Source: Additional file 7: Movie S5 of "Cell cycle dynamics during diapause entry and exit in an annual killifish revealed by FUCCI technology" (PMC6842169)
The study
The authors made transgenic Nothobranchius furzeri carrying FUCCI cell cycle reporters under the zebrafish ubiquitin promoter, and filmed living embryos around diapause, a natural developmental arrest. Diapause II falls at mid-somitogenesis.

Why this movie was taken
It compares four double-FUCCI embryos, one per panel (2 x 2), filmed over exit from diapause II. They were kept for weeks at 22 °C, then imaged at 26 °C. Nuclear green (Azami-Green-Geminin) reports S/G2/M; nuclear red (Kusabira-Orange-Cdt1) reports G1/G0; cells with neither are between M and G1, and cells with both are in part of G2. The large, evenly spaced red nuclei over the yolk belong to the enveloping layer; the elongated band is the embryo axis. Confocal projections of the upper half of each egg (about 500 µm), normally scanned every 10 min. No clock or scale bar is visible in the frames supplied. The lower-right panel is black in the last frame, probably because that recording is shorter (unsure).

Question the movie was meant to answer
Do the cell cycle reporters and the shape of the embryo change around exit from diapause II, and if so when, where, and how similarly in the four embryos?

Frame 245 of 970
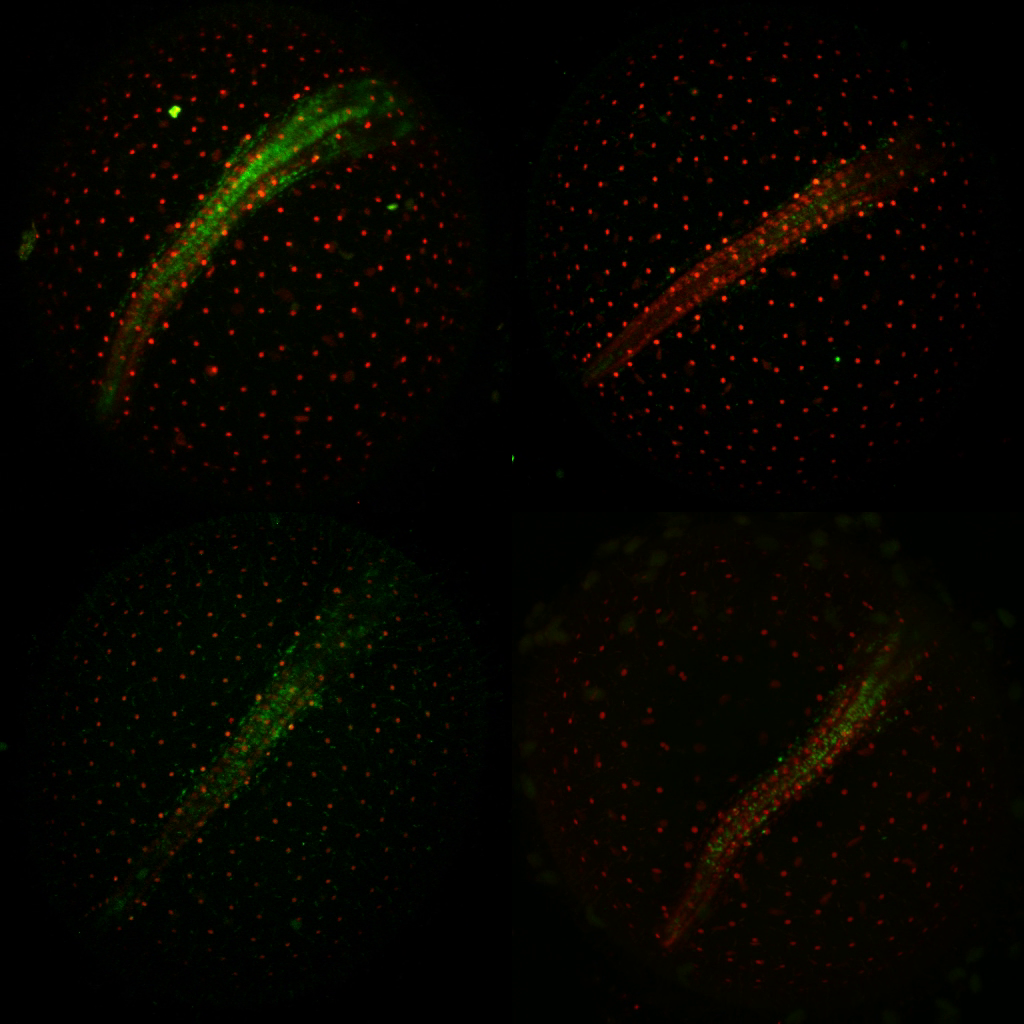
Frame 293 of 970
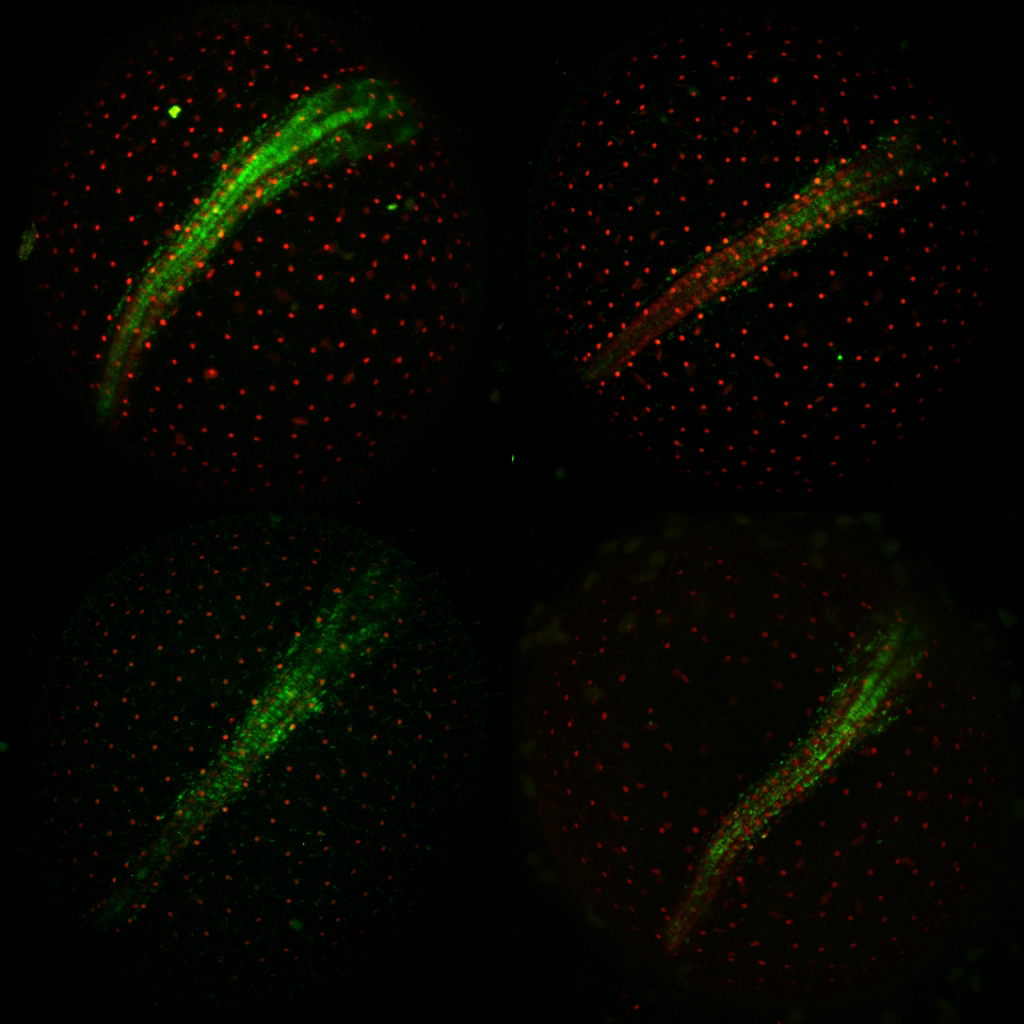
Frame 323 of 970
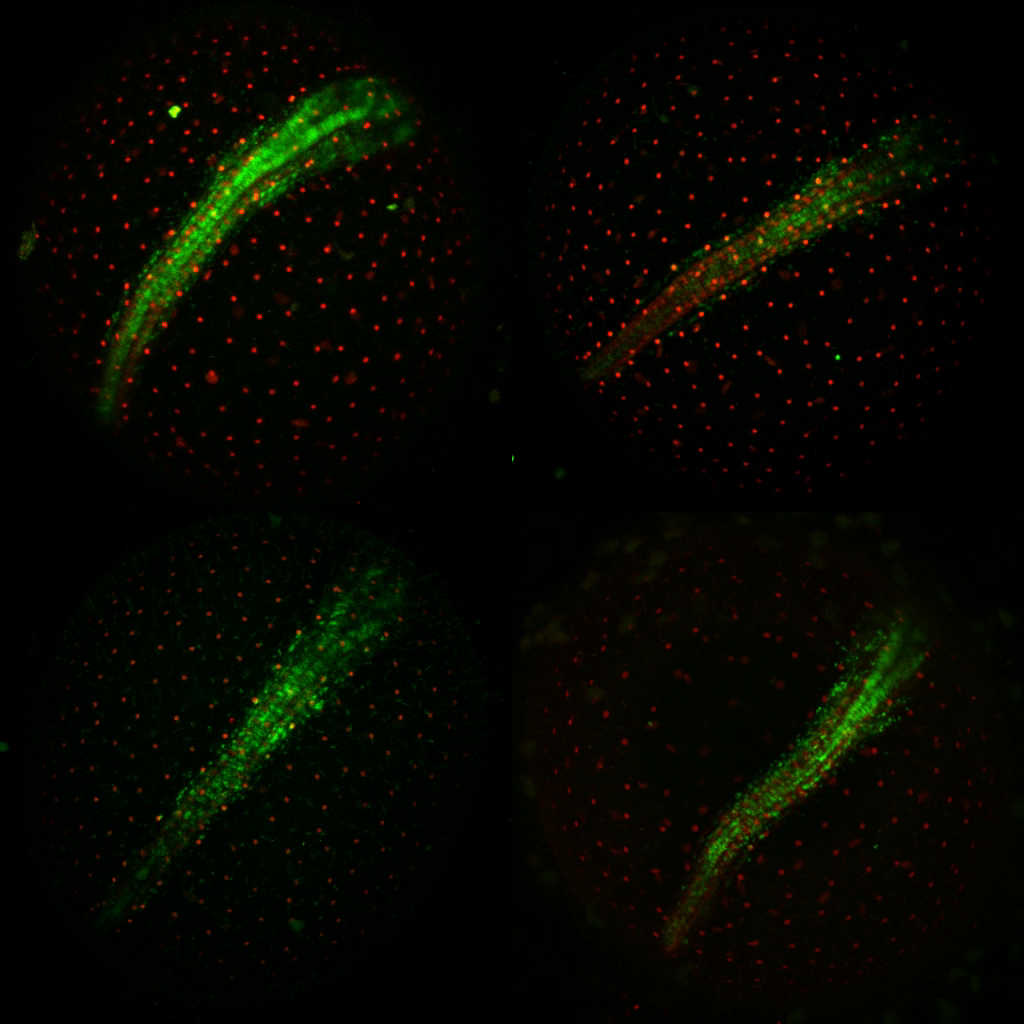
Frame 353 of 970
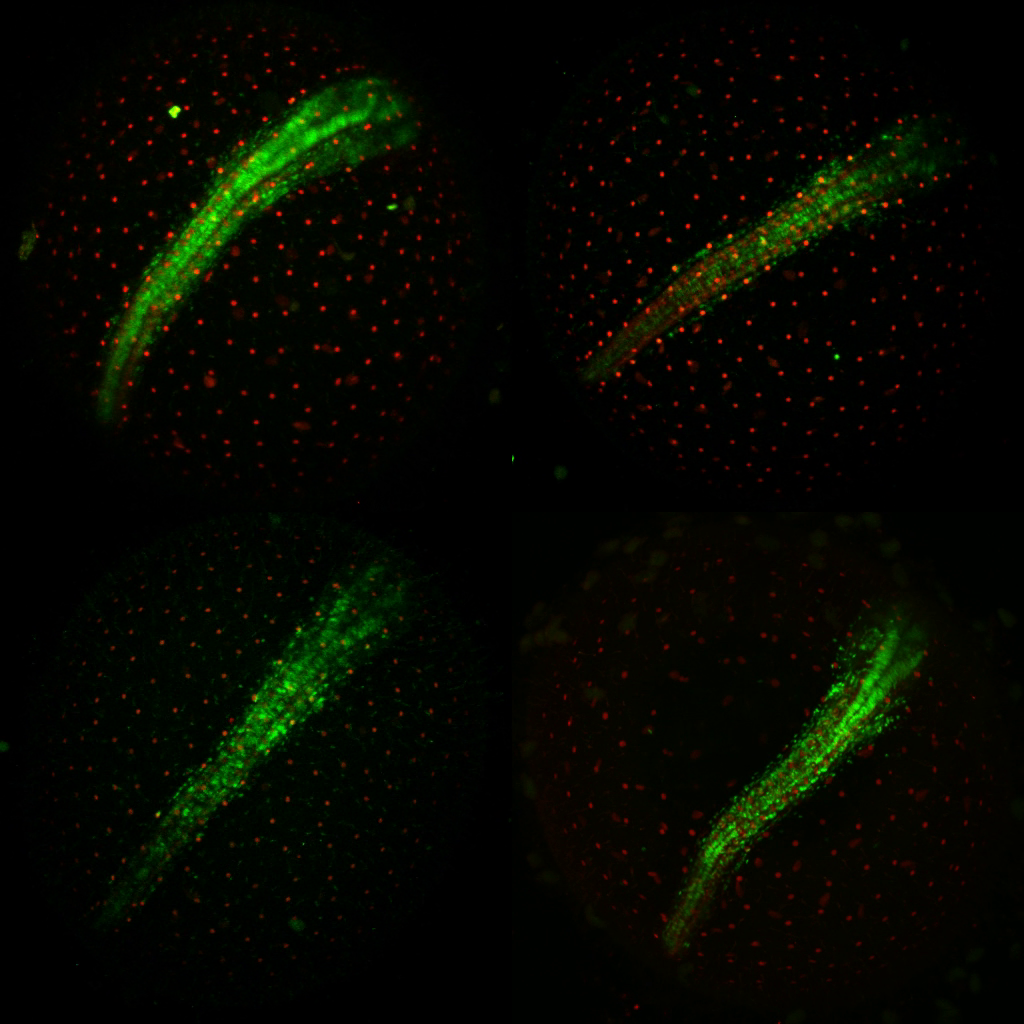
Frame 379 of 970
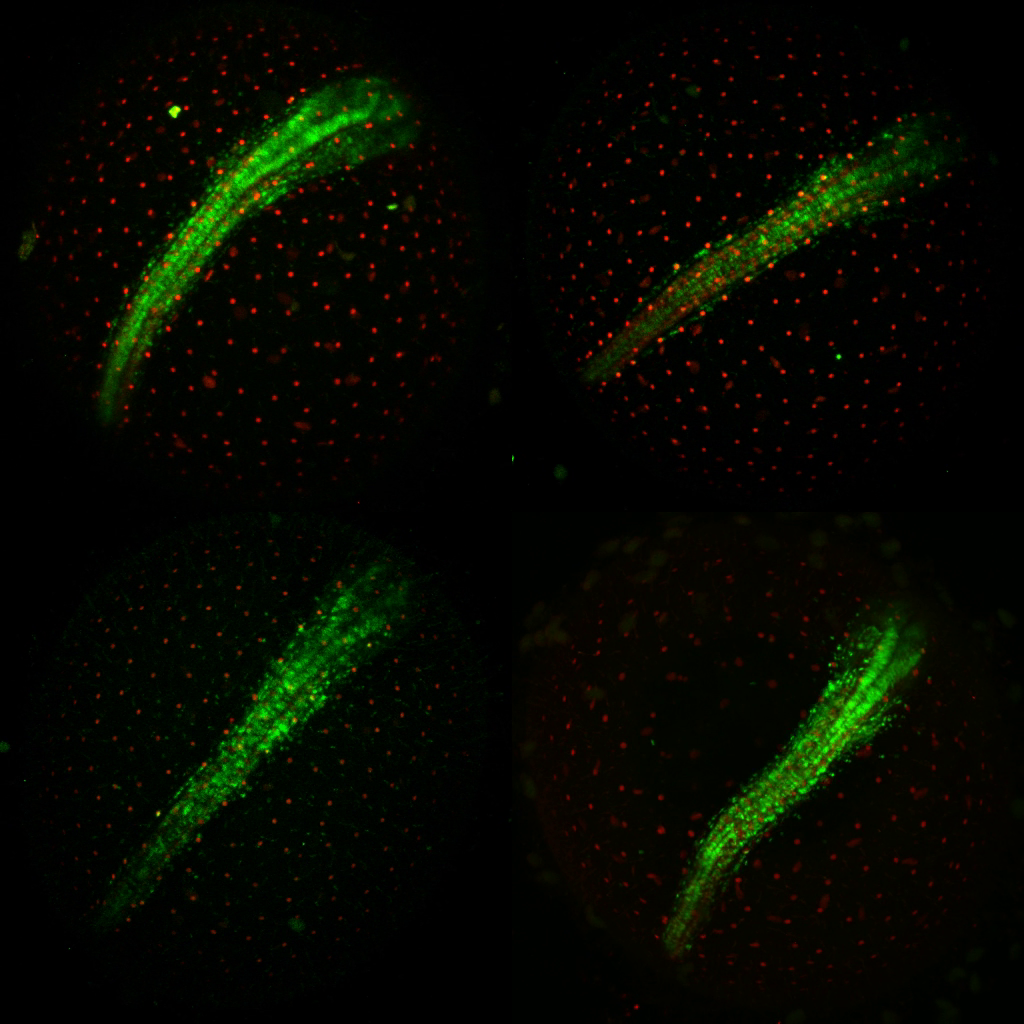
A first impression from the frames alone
Arrested cells re-enter the cycle as a loosely synchronised cohort, head before tail, with a partial second rise. Frames: Geminin rises along a Cdt1-dominated axis, peaks anteriorly (about 14 h in the upper-left embryo, about 17 h in the others), falls anterior-first, then partly returns in medial tissue of the upper-left and lower-right embryos (699-821) and falls again anteriorly by 943. Established: Geminin is destroyed at the end of mitosis, so an asynchronous population should approach a steady level. Inference: a rise, fall and return would fit many cells leaving one arrest point together and staying partly in phase for a second cycle. The spacing of the two rises could then estimate the first cycle length after diapause. Thickening tissue or late-entering cells could mimic the second rise.

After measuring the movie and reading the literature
Waking killifish embryos restart division tail last
In four of four filmed killifish embryos leaving a long developmental pause, the marker of dividing cells came on about one to four hours later in the tail than in the front trunk, and a weak second wave that rose and fell was seen in three of the four.

First, the limits. No nucleus could be followed through both rises and no mitosis or DNA-synthesis stain exists, so the idea that the same cells run a second cycle is untested. One test went against it: in the upper-right embryo no band (0 of 11) shows a second peak that then falls within the movie.

What is seen: in four of four embryos the S/G2/M reporter rises along a red axis, peaks and falls by most of its height. The paper already reports this burst and calls it synchronous.

The paper also says it starts without an antero-posterior gradient, and its summary figure says "simultaneous". Measured in bands scaled to their own peaks, medial tail tissue lags the anterior trunk by 1.1-3.1 h at 10% rise and 1.3-3.5 h at half rise, in four of four embryos. The sign holds in 24 of 24 rise measurements over three masks; lateral values vary widely. Half fall is 2.4-4.1 h later in medial tissue; one lateral value reverses. Tail tissue drifts tailward, which should shrink this lag. Movie S4, very probably the lower-right embryo rendered differently, shows 1.4-3.5 h on the rise. Fig. 13A panel c shows the same lag uncommented. The head tip shows no consistent delay or lead on the rise, so "head before tail" is better put as "tail last". The cause is unknown; added tail cells could contribute.

The second rise is real but weak and uneven: at most 17% of the first peak. A true second peak occurs in 10 of 11 bands upper-left, 4 lower-right, 3 lower-left and 0 upper-right. Spacing is 12-18 h. Only in the upper-left embryo does its timing demonstrably follow the first wave (rho 0.86). Fading debris there excludes gain drift. Fig. S3 plots the rise for that embryo's likely counterpart, embryo 2, but the text calls the late phase a steady state.

Also against a second cycle: red does not return between waves, the movie is a standard-deviation projection, head tissue narrows as it brightens, and a direct-developing embryo shows a similar bump. In favour of the first cycle: in S4, sudden green losses rise three- to fivefold per spot as the wave falls, with few matching gains.

Nearest work: the source paper itself, and the posteriorly moving G1/S window in normal zebrafish notochord. What remains new is the tail lag in four embryos. EdU/BrdU pulses and phospho-histone H3 by axial level would test both points.

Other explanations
1. Neural tube narrowing or deepening mimics the second rise (30%). FOR: S4 head green narrows (FWHM 162 to 122 px) while it brightens; the movie is a z standard-deviation projection, not linear in cell number; the rise is mainly medial. AGAINST: integral still rises 12% then halves; UL full-width means rise too.
2. Late-entering or tissue-specific proliferation, e.g. neural progenitors (30%). FOR: medial/neural location; Fig. 13B (direct development) has a bump of similar size; UR rises late without falling, as a slow developmental change would. AGAINST: almost all non-somite axis was already green in the first wave (frames).
3. Gain, laser or focus drift (<5%): UL debris declines throughout; not tested with comparable debris in the other panels.
4. Tail lag from optics, growth or drift (10%). FOR: the tail curves away and adds cells. AGAINST: bands are self-normalised; drift has the wrong sign; tail is present and red at frame 1; S4 agrees. Newly added tail cells remain possible.

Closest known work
NEAREST: PMC6842169 (source, opened): same movie, same burst; denies an axial gradient; plots but does not discuss the late rise; repeated synchronous peaks described only after diapause I. LEFT AS NEW: the measured tail lag (4 of 4), against the printed statement, and the axial detail of the late rise. PMC4256085 (opened at passages): zebrafish FUCCI, G1/S window travels posteriorly and stepwise in the notochord; same reporter and direction, but normal growth, one tissue, no arrest. PMC7739477 (opened at passages): review repeats synchronised activation; no axial order in the passages read. PMC12268015 (opened at passages): G1 arrest in diapause II; nothing on spatial exit in the passages read. PMC11970524 (opened at passages): diapause gene regulation; no live exit in the passages read. PMC9033001 (abstract only): chick diapause cell cycle.

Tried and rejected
Second peak in UR: 0 of 11 bands once end-of-window maxima are excluded; earlier UR correlation withdrawn. First-peak versus trough correlation: partly built in, since the trough search starts after the peak; not used. Head tip later than trunk: mask-dependent, withdrawn. Lateral-mask timings: erratic, direction only used for the rise. Diffuse red as a G1 readout: no recovery, and confounded by enveloping-layer nuclei and somites. Sudden loss/gain test: informative for the first wave in S4 only. Small 'fixed spots': mostly in tissue; only large UL debris used. Curve matching to prove S4 = LR: not decisive, LL matches almost as well. Movie S3 as a strict control: partial, its axis is still forming. Single-nucleus tracking not attempted; the Methods say nuclei could not be tracked separately at this stage.

